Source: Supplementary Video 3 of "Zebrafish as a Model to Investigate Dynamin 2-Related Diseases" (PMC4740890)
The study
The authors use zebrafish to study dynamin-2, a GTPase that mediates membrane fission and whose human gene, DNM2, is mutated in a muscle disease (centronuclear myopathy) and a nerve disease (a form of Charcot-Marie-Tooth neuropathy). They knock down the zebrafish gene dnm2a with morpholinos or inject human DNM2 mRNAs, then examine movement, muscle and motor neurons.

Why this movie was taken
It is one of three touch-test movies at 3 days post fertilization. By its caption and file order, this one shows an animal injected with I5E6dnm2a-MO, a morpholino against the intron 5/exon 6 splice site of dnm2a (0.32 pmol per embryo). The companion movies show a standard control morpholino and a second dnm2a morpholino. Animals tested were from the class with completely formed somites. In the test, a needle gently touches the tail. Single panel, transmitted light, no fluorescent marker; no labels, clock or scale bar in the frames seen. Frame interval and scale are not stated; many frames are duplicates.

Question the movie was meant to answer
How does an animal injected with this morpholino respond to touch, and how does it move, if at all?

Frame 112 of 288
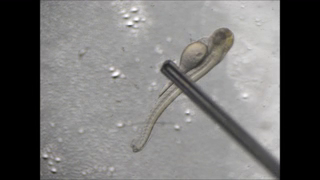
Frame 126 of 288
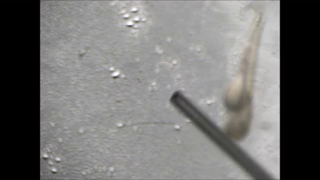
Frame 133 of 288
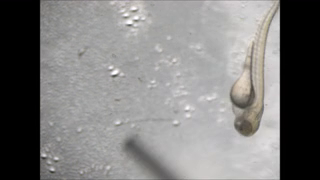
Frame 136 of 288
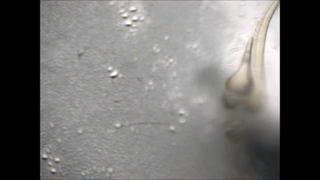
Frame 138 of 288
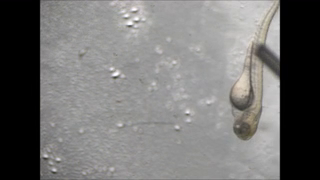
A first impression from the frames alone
Both turn-only bouts end on the opposite flank: the larva rolls over as it reverses. Seen: at 112-115 the larva faces away from the lower edge of the field with its yolk to the left of its heading; by 131-133 it has nearly reversed and its yolk lies to the right. At 236-246 the yolk lies to the right of its heading; by 270-287 it has reversed and the yolk lies to the left. So the upper flank changes each time, while the belly points in nearly the same dish direction before and after. The first breakaway (66-81), which carries the larva straight out, keeps the yolk on the same side. The notes describe rotation of about 150 degrees but not this change of flank. Inference: in a side-lying fish a left-right trunk bend acts vertically, lifting the body off the dish, which would fit the defocus. The net movement resembles one large yaw turn about the dorsoventral axis, with a brief upright or belly-up phase (near 262 the yolk looks almost centred on the body axis). Propulsion may then go into lift and roll, giving little travel without requiring weak muscle.

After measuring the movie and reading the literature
Touched fish larva rolls onto its other side
In two of four touch responses, one dynamin-2-knockdown zebrafish larva turned around and settled with its other side facing up, but nothing shows that this rolling causes its short travel or differs from normal fish.

What cannot be tested comes first. Both control larvae leave view too fast to score, and the film has no side view, so neither cause nor lift can be judged. All counts concern one larva and four touch bouts.

The larva rests on its side, so the yolk's position left or right of its heading tells which flank is up. In 2 of 4 bouts that flank reverses between resting frames. In bout A the yolk goes from left (frame 112, +9.7±3.7 px) to right (131, -10.5±3.6), with a turn of about 150 degrees and 0.4 body length of travel. In bout B it goes from right (246, -9.6±3.7) to left (284, +4.5±3.6), with about 175 degrees and 0.27 body length. A separate outline test gives the same signs, though weakly at 112 (+0.5; 117 gives +3.4). Background specks stay put, so the view was not mirrored. Belly direction in the dish is nearly kept in both. B ends oblique, with two eye-like spots and gut over yolk, so it is less than a full flip.

The first reader left out bout C (156-180). There the larva reverses heading with the same flank up (165), rolls to a yolk-centred pose (167) and leaves the field after at least 0.9 body length. By hand it ends on the other flank (172, +9.5±4.0), but that frame is blurred and the outline test disagrees (-0.6). Even so, reversal occurs without a net flank change, and rolling occurs during travel. The first bout keeps its flank until it is lost from view. The proposed link from roll to short travel is therefore unsupported.

Elsewhere, a CMT-mRNA larva probably lands on its other flank (Video 6, -2.0±1.3 px after), and an ATG-morpholino larva rolls to a two-eye pose; its later change follows needle handling. The paper calls the CMT behaviour 'instantaneous overturning of the animal without escape' but describes this morpholino only as weak contraction, slow swimming and short distance. Figs 3 and 4 and Supplementary Figs 5-7 show no posture.

The likeliest reading is ordinary. Zebrafish begin to hold the back up only at about 3 dpf and are thought to be unstable in roll, so a side-resting larva may settle on either side after a bout. Needle push and a true knockdown effect remain open. High-speed film of control larvae starting side-down would decide.

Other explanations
1. Needle turns the larva over (about 15%). For: needle at the trunk before A, B and C. Against: tip stays near its place in A and B while the larva moves away, and B's heading and roll keep changing from 266 to 284 with the needle withdrawn. Contact force not measurable.
2. Weak or uneven contraction from dnm2a loss makes the larva overturn, like the paper's CMT overturning (about 20%). For: Video 6; reduced birefringence in the I5E6 group (Fig. 4B). Against: no scorable control; bout C is vigorous.
3. Inner-ear defect from knockdown (about 5%): no ear data in what I read.
4. Mirror, splice or duplicate artefact: excluded for A and B by fixed specks and in-between poses. The larva is out of view at about 84-91 and 188-221 and returns with the needle; side changes across those gaps were not counted.

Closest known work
Nearest: PMC4740890 (source, opened): overturning on touch after CMT mRNA. Same: turning over without escape. Differs: mRNA, 48 hpf, no flank scoring. What is left as new: flank reversal in 2 of 4 bouts of one I5E6-MO larva.
PMC2941499 (opened): balance begins at about 3 dpf; touch normally gives upright forward movement; rock solo and cdh23 mutants have balance defects. Differs: eye movements, no dnm2.
PMC10006170 (opened in passages): roll correction by a body bend; authors suggest instability in roll. Differs: small tilts, no touch.
PMC3572173 (opened in passages): 87.2% of dnm2 morphants fail to respond to tail tap at 3 dpf; no rolling in passages read.
PMC10723429 (opened in passages): balance improves over the first week.
PMC10281257 (opened in passages): swim bladder inflation; nothing on side-resting at 3 dpf found.
PMC3882057 (opened; searched words gave no match).

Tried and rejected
Roll as a mark of turn-only bouts: weakened by bout C, which rolls while travelling, though its final flank is not confirmed by the outline test. Specific to this morpholino: rolls also seen in Videos 2 and 6. Absence in controls: not testable. Mirror or splice artefact: rejected for A and B. Belly-up versus back-up at 258: unresolved; the yolk only looks nearly centred (hand +6.2±3.8, outline +2.5). Lift from defocus: not measurable. Searches for rolling in dnm2 or myopathy larvae gave no direct match.

